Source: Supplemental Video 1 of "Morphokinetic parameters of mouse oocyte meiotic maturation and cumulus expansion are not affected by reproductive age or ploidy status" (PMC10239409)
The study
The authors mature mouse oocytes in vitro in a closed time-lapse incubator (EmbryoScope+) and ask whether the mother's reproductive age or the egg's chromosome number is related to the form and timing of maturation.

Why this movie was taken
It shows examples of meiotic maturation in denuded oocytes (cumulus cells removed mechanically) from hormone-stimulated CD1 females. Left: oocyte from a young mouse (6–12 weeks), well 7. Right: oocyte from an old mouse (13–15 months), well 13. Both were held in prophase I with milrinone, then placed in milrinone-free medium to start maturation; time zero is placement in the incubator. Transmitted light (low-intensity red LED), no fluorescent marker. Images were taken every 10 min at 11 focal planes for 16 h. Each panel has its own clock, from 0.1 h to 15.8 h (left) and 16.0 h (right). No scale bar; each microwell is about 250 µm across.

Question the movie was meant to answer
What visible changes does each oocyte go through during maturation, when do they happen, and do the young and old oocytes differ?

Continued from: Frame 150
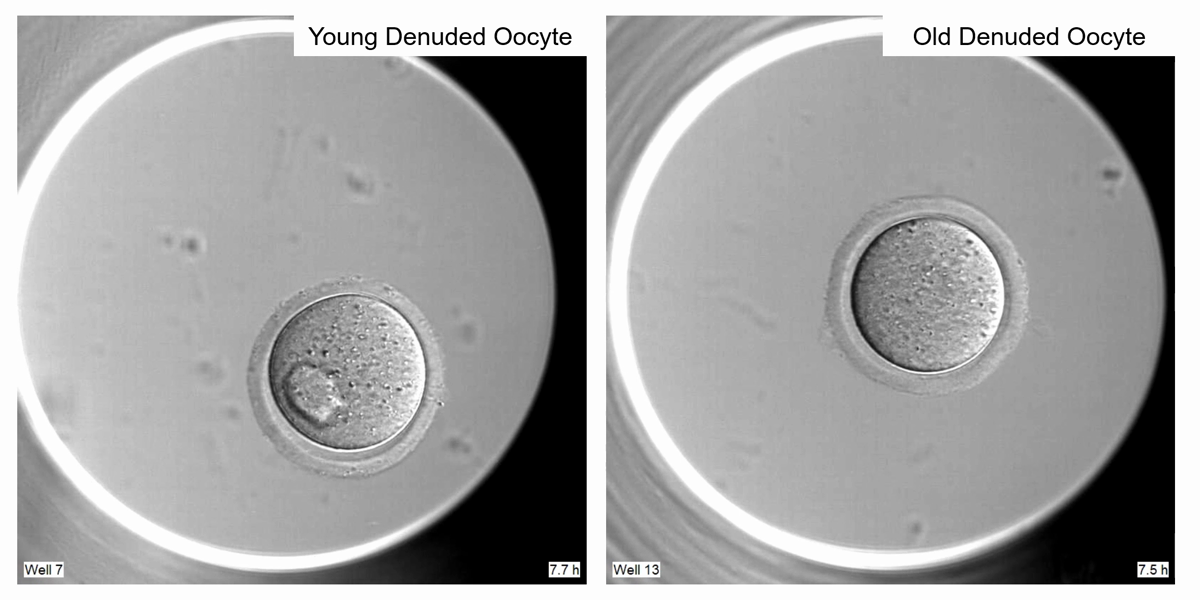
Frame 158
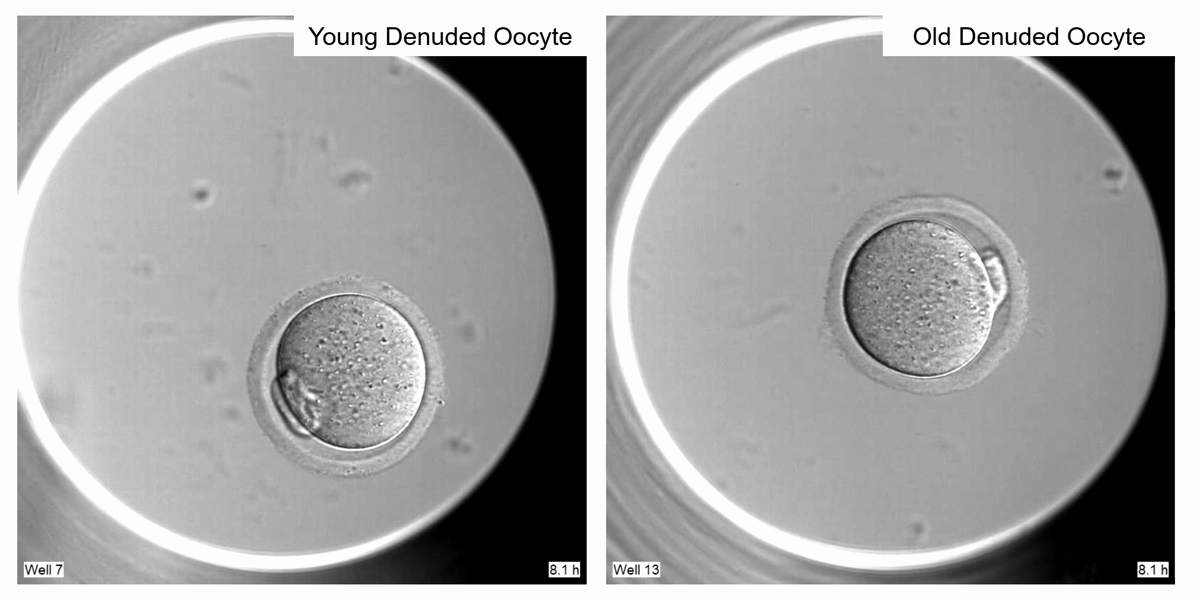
The old oocyte now divides too, extruding its first polar body about 0.4 h after the young one's first sign. It is still round at 7.7 h. By 7.9 h one stretch of cortex has flattened between two blunt corners, and by 8.1 h a small, irregular polar body sits there under the zona. The flattening probably reflects actomyosin reshaping the cortex over an anaphase spindle, which must have arrived there unseen. The oocyte has shifted away from that side and perivitelline space has opened around the polar body, which probably pushes against the zona. The cortex is drawn out to a point at its base, so it may not be fully pinched off.

In the young oocyte, the refractile body slides to the cell margin and now straddles it, confirming a polar body; the oocyte probably rolled inside its zona.

Both cells have thus segregated one chromosome set, though accuracy is unknown. The small lag, about two images, is confounded by viewing angle and is no age effect.

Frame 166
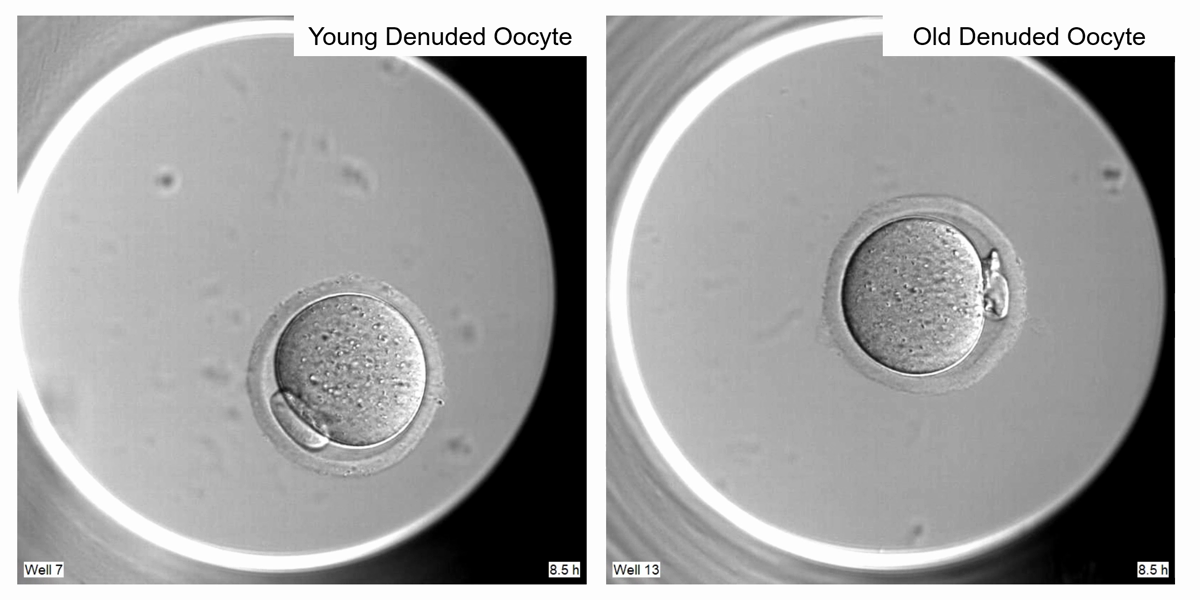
Both oocytes are finishing the unequal division of meiosis I, as their first polar bodies separate and change shape. In the old oocyte, the cortical point at the polar body's base at 8.1 h gives way by 8.3 h to an angular body with a side projection, set against flattened cortex. By 8.5 h this body is smoother and longer, lies along the oocyte and is joined at most by a narrow base. An actomyosin ring closing around the spindle midzone probably causes this narrowing, while uneven cortical tension makes the irregular shape. Final severing cannot be seen.

The young oocyte's polar body changes from rough and folded to a smooth oval, suggesting its cortex is relaxing after constriction. It was also irregular about 0.6 h after its first sign, so the old one's shape need not reflect age.

In other mouse oocytes, the retained chromosomes now assemble a metaphase II spindle without re-forming a nucleus. Neither cell shows a nucleus, but the spindle is invisible here.

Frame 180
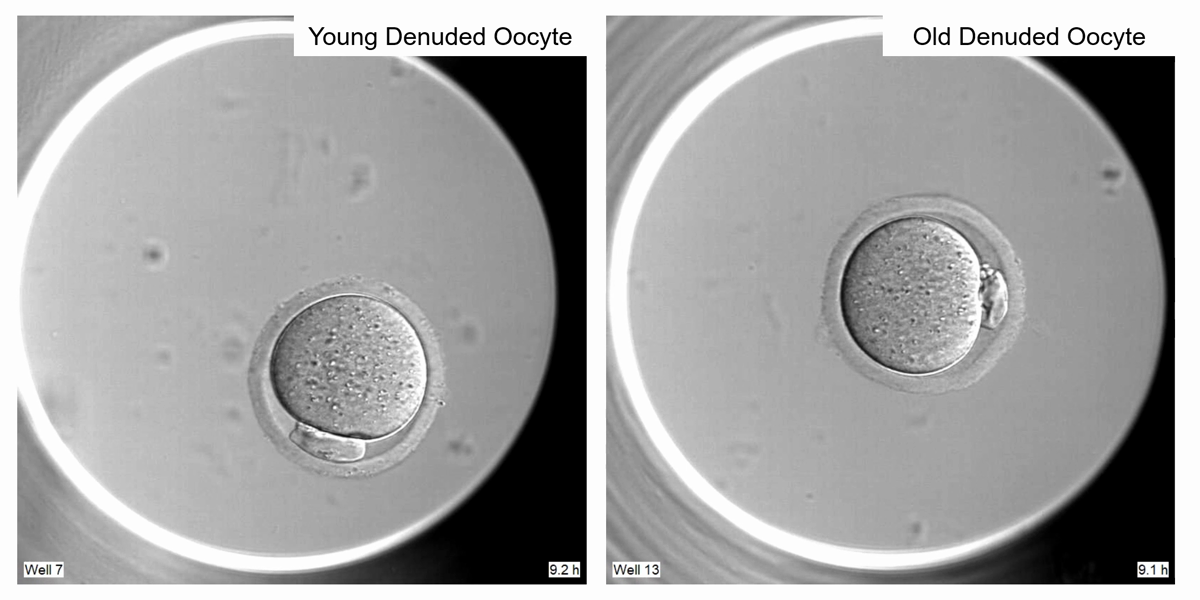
Both oocytes have passed the main shape change of meiosis I, but their polar bodies are still moving and remodeling. The young oocyte's polar body goes from overlapping the cytoplasm to lying fully beside the cell, against a flattened stretch of cortex, and travels roughly 30° around the margin. Neither the zona nor the oocyte's granules turn with it, so the polar body is probably sliding over the surface, or being carried by the cortex, while the cell beneath stays put. A slight roll that brings it out to the side could add to this. By 9.2 h the polar body is blunt-ended and creased again, so the earlier idea that its cortex was simply relaxing needs weakening; viewing angle and squeezing against the zona may contribute.

The old oocyte's polar body loses its long side projection by about 8.7–8.9 h and becomes more compact, with small rounded lobes at one end by 9.1 h. These could be membrane blebs from uneven actomyosin tension or early fragmentation.

Neither oocyte re-forms a nucleus, consistent with a direct transition toward metaphase II. Neither polar body's shape reveals whether chromosomes segregated correctly.

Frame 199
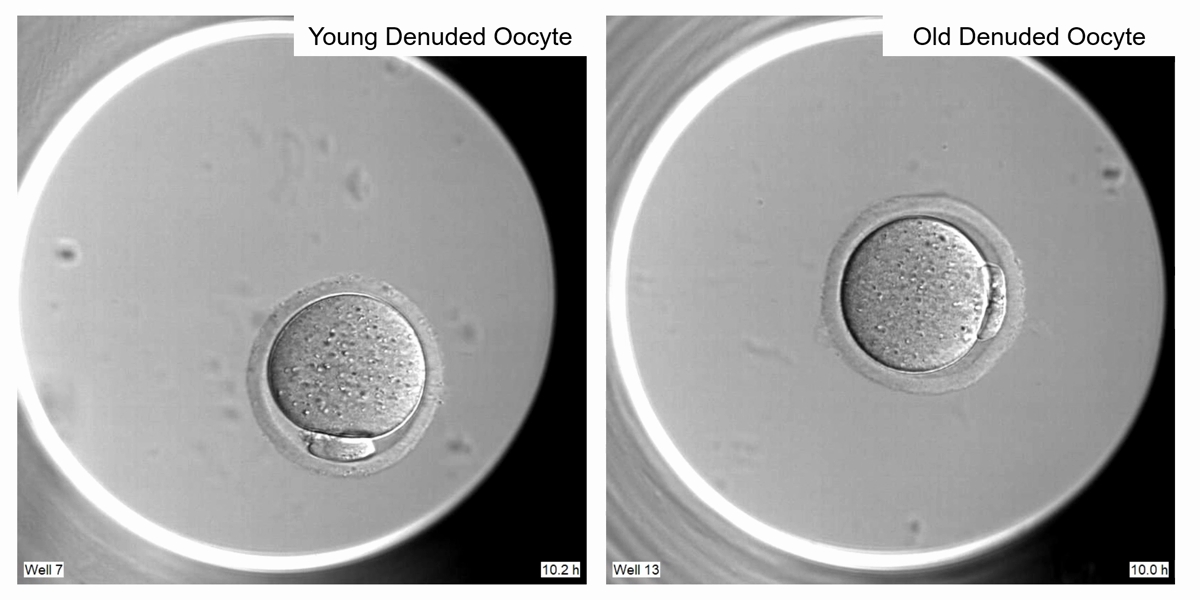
Both oocytes have settled after the first division, and the remaining activity is mostly in their polar bodies. The old oocyte's polar body goes from lobed and angular at 9.1–9.2 h to a smooth, elongated body by 9.4 h, then lies along the cell surface. The small lobes do not persist, so the earlier suggestion of early fragmentation is weakened; transient blebs, retracted as cortical actomyosin tension evened out, fit better. By about 10 h this polar body overlaps the oocyte's edge, probably because the oocyte turned slightly or the body slid over it.

The young oocyte's polar body moves a little further around the margin and stays blunt-ended against flattened cortex. From about 9.4–9.6 h a small cluster of vesicles or buds sits at its trailing end, between it and the oocyte. They may be blebs or scraps of membrane left from division. The main body changes little after about 9.6 h, and the oocyte's granules now hold much of their pattern from image to image, so the cell is calm.

Neither cell re-forms a nucleus or divides again. In other mouse oocytes, CDK1 activity rises again now and a metaphase II spindle assembles beneath the cortex near the polar body, but that spindle is invisible here. The two ages again look alike in stage.

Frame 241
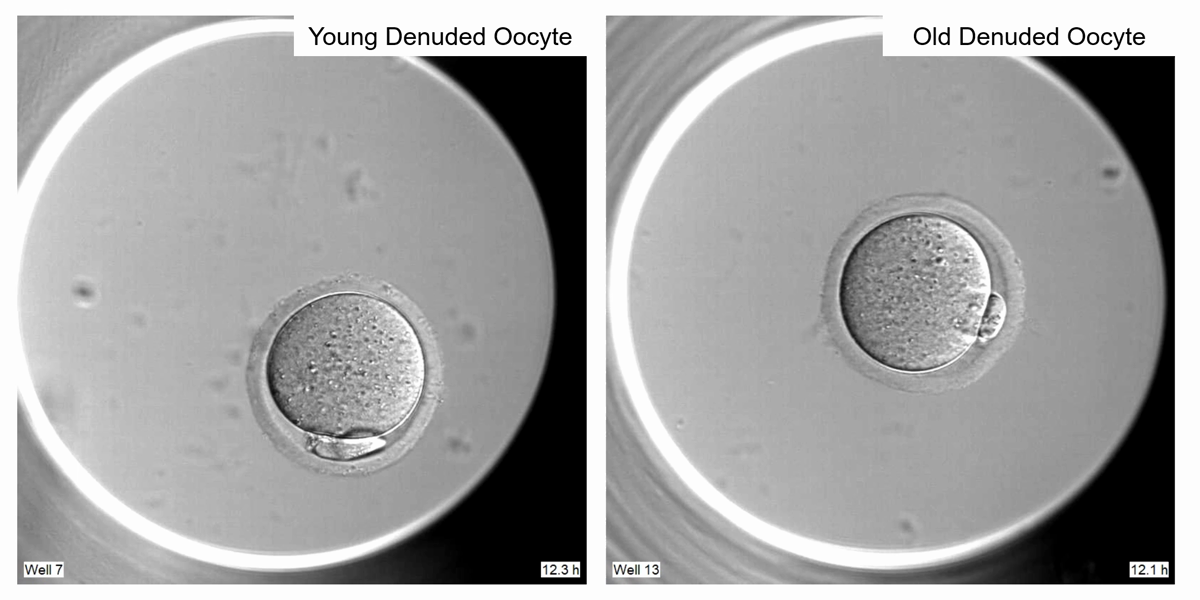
Both oocytes have probably reached or are approaching metaphase II arrest: neither re-forms a nucleus or divides again, and only the polar bodies visibly change. In other mouse oocytes, EMI2 restrains the anaphase-promoting complex at this stage, keeping CDK1 active and sister chromatids joined until fertilization.

The old oocyte's polar body shortens from a long strip to a compact cap, mostly between 10.0 and 11.5 h, then changes little. One end draws in along the margin while the other stays nearly in place. The oocyte's granules do not turn with it, so the polar body is probably contracting or reshaping itself rather than riding on a turning cell. Tilting of the body above or below the oocyte would also foreshorten it, so a loss of volume is not established. Its contents look coarser by 12.1 h, and a tiny bright bud appears where one end meets the cortex, which may be a bleb or a small fragment.

The young oocyte's polar body stays in place but tapers at one end, while a lens-shaped fold or gap grows clearer beside the oocyte. The small buds at its other end persist. Its membrane is probably still remodeling. These different shapes indicate neither an age effect nor chromosome number.

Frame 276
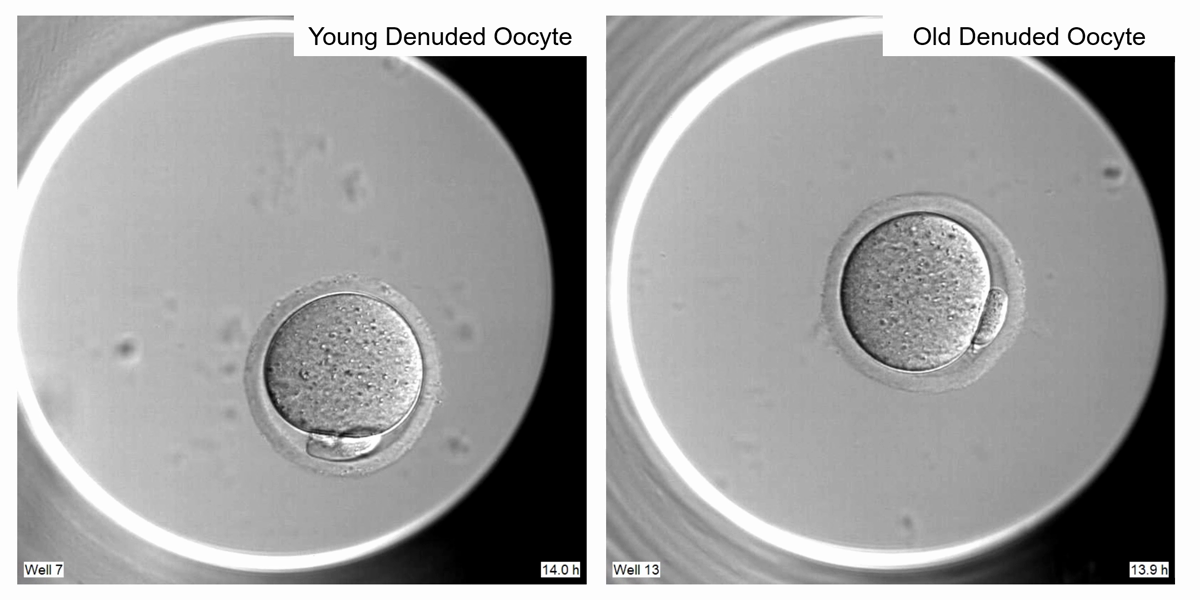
Both oocytes remain consistent with metaphase II arrest: neither re-forms a nucleus, divides again or adds a second polar body. With no sperm to trigger a calcium rise, EMI2 would be expected to keep holding back the anaphase-promoting complex, although that activity and the spindle are invisible here.

The old oocyte's polar body lengthens again. It is still a compact cap overlapping the cell at 12.5 h, extends along the margin by about 13.1–13.3 h, and by 13.9 h lies as a narrow strip against re-flattened cortex, with the small bud still at one end. It grows at the end opposite to the one that drew in earlier, and the oocyte's granules again do not turn. Reversible reshaping or sliding of the polar body therefore explains the swing better than rotation of the cell, though tilting of the body itself could contribute. The recovery also argues against lasting shrinkage.

The young oocyte's polar body stays in place but loses some of its taper, and the lens-shaped gap beside it becomes a less distinct crease. The buds at its end merge into a smooth outline by about 13.5–13.9 h, which suggests blebs being resorbed, although they may have moved out of view. Neither polar body breaks up, and the two ages match in stage.

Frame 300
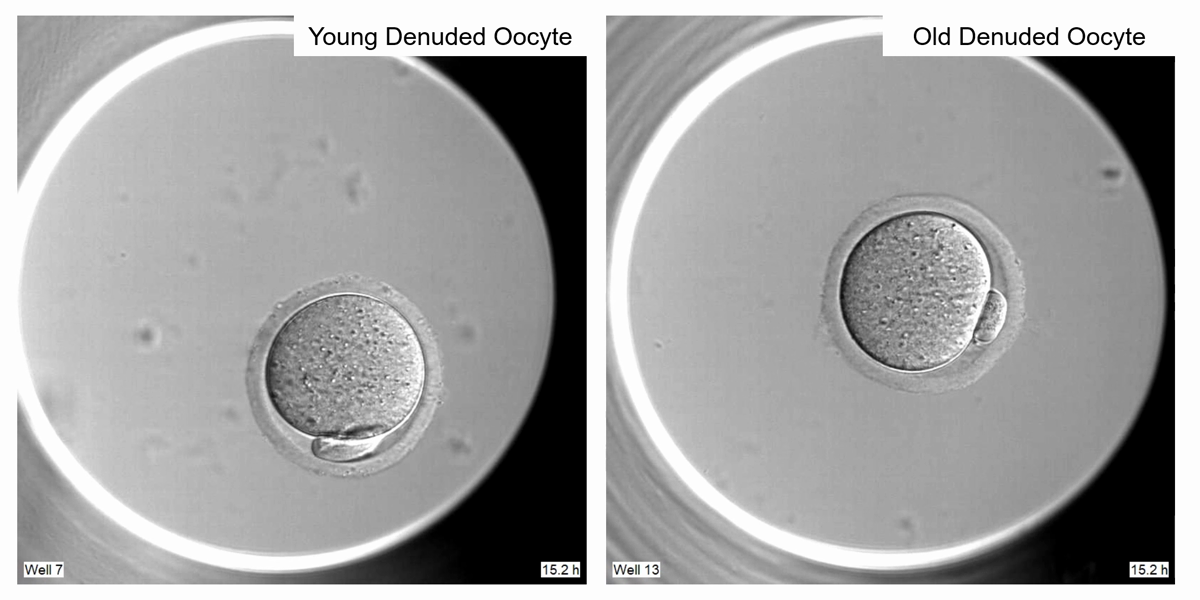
Both oocytes hold their probable metaphase II arrest. Neither forms a pronucleus, extrudes a second polar body or fragments, so there is no visible sign of spontaneous activation, which other work links to falling CDK1 activity as unfertilized eggs age. This outward stability cannot show whether the spindle or chromosomes are intact.

The young oocyte's polar body stays against the same flattened cortex, but its blunt, creased outline becomes smoother by about 14.4 h, with a rounded end and a tapering one, then changes little. The old oocyte's polar body goes from a narrow strip to a slightly shorter, broader oval, and its pointed end becomes blunter. Residual actomyosin tension and squeezing under the zona probably reshape these soft bodies, although slight turning could contribute. The renewed taper in the young cell suggests reversible shape changes rather than steady relaxation or breakdown. No stage difference between the ages appears.

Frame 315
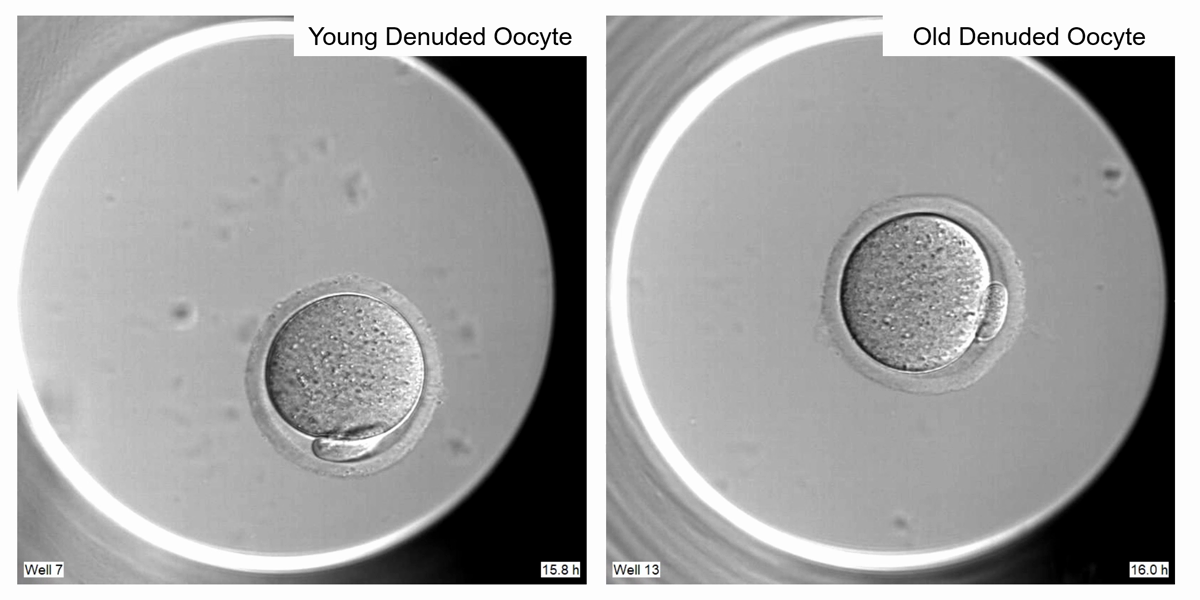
Both oocytes end the recording in probable metaphase II arrest: neither forms a pronucleus, extrudes a second polar body or fragments. The young oocyte and its polar body barely change up to its last image at 15.8 h, where its panel stops. The old oocyte's polar body comes to overlap the cell edge a little more by 16.0 h, and the neighbouring cortex looks less flattened. The oocyte's granules do not turn, so slight tilting or reshaping of the polar body is the likelier cause.

Across the movie, both cells follow the same order: GVBD (by 1.0 h in the young, 0.7 h in the old), first polar body extrusion from about 7.5 h (young) and 7.9 h (old), then arrest. The interval between these steps is about 6.3–6.7 h in the young cell and 7.0–7.4 h in the old, and presumably covers spindle assembly and chromosome attachment. The old cell starts slightly earlier and divides slightly later, but one pair, with the two polar bodies seen from different angles, is no evidence of an age effect. In related work, nocodazole-induced chromosome errors delayed polar body extrusion by hours [PMC11099657]. Neither cell shows a delay of that size, yet normal-looking maturation cannot reveal whether either egg's chromosome number is correct.

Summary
Each oocyte begins in prophase I, held there by high cAMP and PKA. From other work, milrinone removal lets PDE3A lower cAMP, so CDK1–cyclin B activates and dismantles the nucleus, or germinal vesicle. Here the nucleolus disappears between 0.8 and 1.0 h in the young oocyte and between 0.5 and 0.7 h in the old one, marking germinal vesicle breakdown (GVBD). Both cells widen by about 5% by 2.5 h.

Both cells then stay round and granular until after 7 h. This quiet period presumably covers spindle assembly, chromosome attachment and actin-driven spindle migration, all invisible here. The young cell's finer-textured center slowly fills with granules, and the old cell's granules circulate for a time. Once the spindle checkpoint is satisfied, the anaphase-promoting complex should release separase, and homologs part.

The first polar body appears from about 7.5 h in the young oocyte, seen face-on, and from 7.9 h in the old one, where the cortex flattens first. Both polar bodies then change shape for hours. Neither oocyte re-forms a nucleus or divides again by 15.8 or 16.0 h, consistent with metaphase II arrest, which EMI2 is known to maintain.

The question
The movie answers the first two parts clearly, within the roughly 12-min spacing of most images, and the age comparison only partly. Both oocytes lose the nucleus (present at 0.1 h, gone by 1.0 h), pass through a long phase without visible landmarks (3.1–6.9 h), extrude a polar body (7.5–8.5 h) and remain arrested (10–16 h).

The old oocyte breaks down its nucleus 0.1–0.5 h earlier and shows extrusion about 0.4 h later. GVBD to the first sign of extrusion therefore takes 6.3–6.7 h in the young cell and 7.0–7.4 h in the old. Published young control oocytes in the same system average 0.9 h to GVBD and 8.8 h to complete polar body separation [PMC11099657], a later endpoint than the first sign used here. One cell per age, seen from different angles, cannot establish an age effect. Spindles and chromosome number are not visible.

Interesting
1. Both oocytes widen by about 5% (roughly 16% in volume if spherical) between about 0.5 and 2.5 h, inside a zona of unchanged size and to a similar degree at both ages. They may swell after transfer or as volume control changes: zona attachment is released and GLYT1 switches on after ovulation is triggered [PMC5429605]. Another mouse study reports that oocytes get smaller after GVBD [PMC9377708], so this is unexpected. Confidence is moderate for the widening and low for the cause. Measuring volume from all 11 planes, with altered osmolarity or blocked GLYT1, would test this.

2. The old oocyte's granules turn by about 35–40° between 3.3 and 5.2 h while its zona stays still, faster inside than near the cortex; the young oocyte shows no comparable turn. Cytoplasm may circulate, or the cell may turn. Confidence is moderate for the motion and low for the cause. Labelled cortex and organelles, with and without actin inhibitors, would separate these.

3. Polar bodies keep changing shape for hours: the old one goes from strip to cap and back, and the young one slides, creases, tapers and carries transient buds. The oocyte's granules mostly stay in place meanwhile, so turning of the cell is the weaker explanation and a contractile or sliding polar body the better one. Confidence is moderate, because the body itself may tilt. Three-dimensional membrane imaging with myosin inhibition after extrusion would test this.

